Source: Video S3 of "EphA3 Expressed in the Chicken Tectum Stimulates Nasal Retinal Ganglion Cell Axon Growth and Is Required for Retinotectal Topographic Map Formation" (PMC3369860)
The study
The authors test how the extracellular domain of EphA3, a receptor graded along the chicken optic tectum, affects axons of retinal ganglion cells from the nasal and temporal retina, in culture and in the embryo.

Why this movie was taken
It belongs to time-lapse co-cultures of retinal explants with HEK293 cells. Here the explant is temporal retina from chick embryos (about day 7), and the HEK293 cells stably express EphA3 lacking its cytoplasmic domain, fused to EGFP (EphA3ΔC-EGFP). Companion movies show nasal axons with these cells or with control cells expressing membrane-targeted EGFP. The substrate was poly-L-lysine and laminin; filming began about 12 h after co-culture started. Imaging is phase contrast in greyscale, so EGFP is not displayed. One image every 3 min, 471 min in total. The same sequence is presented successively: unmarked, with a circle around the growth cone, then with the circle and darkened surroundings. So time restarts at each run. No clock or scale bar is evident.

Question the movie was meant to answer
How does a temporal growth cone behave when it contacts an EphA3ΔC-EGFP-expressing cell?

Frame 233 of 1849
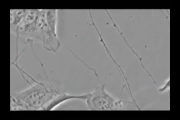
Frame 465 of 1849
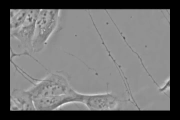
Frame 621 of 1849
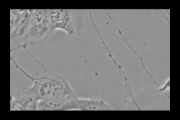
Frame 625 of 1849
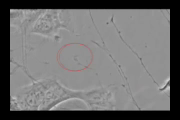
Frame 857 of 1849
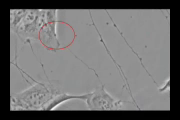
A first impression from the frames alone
The outermost swelling retreats toward the kink varicosity while the presumed tip stays on the HEK cell: possible late detachment or severing. Seen: around frame 529 a discrete dot ends the visible thread near the HEK margin. By frames 581 and 621 it lies progressively closer to the large varicosity, which does not move. Its distance to that varicosity falls to less than half in a little over an hour. Over the same time its separation from the dense spot on the HEK cell widens greatly. The replays (1162, 1215, 1237; 1796, 1849) show the same. Known: a severed or detached axon commonly retracts behind a terminal bulb. Inference: this could be a retraction bulb, leaving the growth cone as a remnant on the EphA3 cell. That would be a different outcome from durable holding by an intact axon. The competing reading is a swelling sliding retrogradely on a taut thread too thin to resolve; the swing of the visible segment toward the HEK spot supports this.

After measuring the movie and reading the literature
A swelling slides along a still-attached, stretched axon
In one axon, the dot that seems to pull back from the EphA3-bearing cell moves to and fro, and the paper's sharper still picture shows a very faint thread still running past it to the cell's edge, so the axon had probably not come off.

Two limits come first. No label marks membrane or cytoplasm, so a thin axon shaft cannot be told from an empty tether; and the movie is too coarse to show the distal thread: an averaged profile finds the proximal thread but not its distal part, even when the dot lay farther out. This is one axon, and the replays are copies.

The question was whether a temporal retinal axon held by an EphA3-bearing HEK cell tears loose late in the movie. The retreating dot is real: its distance to a stationary varicosity falls from 43.9 px at frame 529 to 16.8 px at frame 621, about 70 minutes.

Severing is not supported. The last panel of Fig. 4E, sharper than the movie and matching its final images by proportion, shows a faint line running on from the dot to the HEK margin beside the arrowed tip, although it nearly fades out for a short stretch midway. From frame 501 to 617 the spot on the HEK cell swings through about 22 degrees as seen from the kink and the dot stays within 0.94 px RMS of the moving line, against 5.1 px for a frozen spot. The dot also reverses: outward from 493 to 545, inward to 565, slightly outward to 581, then inward to the end. Some of these turns could be one swelling replacing another, as frames may be blended. A swelling on one of two neighbouring axons makes a similar round trip; the main swelling on the other hardly moves after frame 221.

Hence the likeliest account is a swelling sliding on a thin, taut, still-attached segment. Attachment up to the cell margin I put at 93%, and the sliding-swelling account at 80%. The content of the swelling and the force on it are inference; cryo-tomography of other axons found organelles in most such swellings.

The serious rival is withdrawal of axoplasm from a bound tip, leaving a fine fibre, a form known from collapsing growth cones. It is favoured by an abrupt thick-to-thin step in Fig. 4E at about frame 461, by the faintness of the final line, and by the fast inward run as filming ends. It is disfavoured because the dot was back near the cell edge by about frame 550, and the span from kink to spot stays at 25-26 um during the last run. I give it about 15%.

The paper states adhesion and does not comment on the swelling in the passages read. The companion movies show nasal axons and offer no comparable tether. Nothing here tests a role for EphA3.

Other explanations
(a) Severed or detached axon with a free retraction bulb and a growth cone remnant on the cell: about 5%. For: net inward movement; no visible thread in the movie; short faint stretch in the Fig. 4E line. Against: the line on both sides of that stretch, collinear and reaching the cell; reversals; tracking of the spot.
(b) Axoplasm withdraws from a still-bound tip, leaving a fine retraction-fibre-like tether (subtype in PMC3705140): about 15%. For: thick-to-thin step already at about frame 461, fainter line beyond the dot at the end, fastest inward run as filming stops. Against: by about frame 550 the dot was back near the HEK edge (Fig. 4E panel 8), so any withdrawal was reversed once; the span kink-to-spot does not change in the last run.
(c) Drift, compression or replay artefact: <1%. Against: stationary varicosity, same dot in the published stills.
(d) Successive swellings rather than one: about 30%, mainly at 493-501; then the reversals would be partly identity changes, which weakens point (2) but not (1) or (3).

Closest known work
PMC3369860 (opened): the same axon; adhesion reported, sliding swelling visible only in Fig. 4E.
PMC9406316 (opened; nearest for the swelling): varicosities of hippocampal axons, about half with a mitochondrion, on shafts so thin that large cargo would need a change of diameter. Same: swellings on very thin continuous shafts. Differs: no swelling sliding on a cell-tethered axon.
PMC3705140 (opened; nearest for the rival): retraction bulbs and retraction fibres during growth cone collapse in NG108-15 cells. Same: compact bulb, fine trailing fibre. Differs: there the bulb withdraws with the neurite; here it reverses and the tip remains on a cell.
PMC4865487 (abstract opening only, not opened): bidirectional mitochondrial movement in axons, including retrograde from axon ends.
PMC5478281 (abstract opening only, not opened): axon tension and zippering in explant cultures.
Left as new: nothing beyond one unlabelled example of a mobile swelling.

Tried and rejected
Automatic ridge angle near the kink followed the spot overall (r = 0.91 from frame 505) but stuck or jumped at 545-577, and for 573 onward r was only 0.44; dot offsets were used instead. Before 501 the ridge angle did not follow the spot, so tautness is claimed only from 501. Gap profile: no thread found, but no power (its blank control crashed and was not rerun). My first count of '2 of 2' neighbouring axons with reversals did not survive tracking and is now 1 of 2. Counting several dots: dropped because of possible frame blending. Searches for mobile swellings gave no closer match by title or abstract.

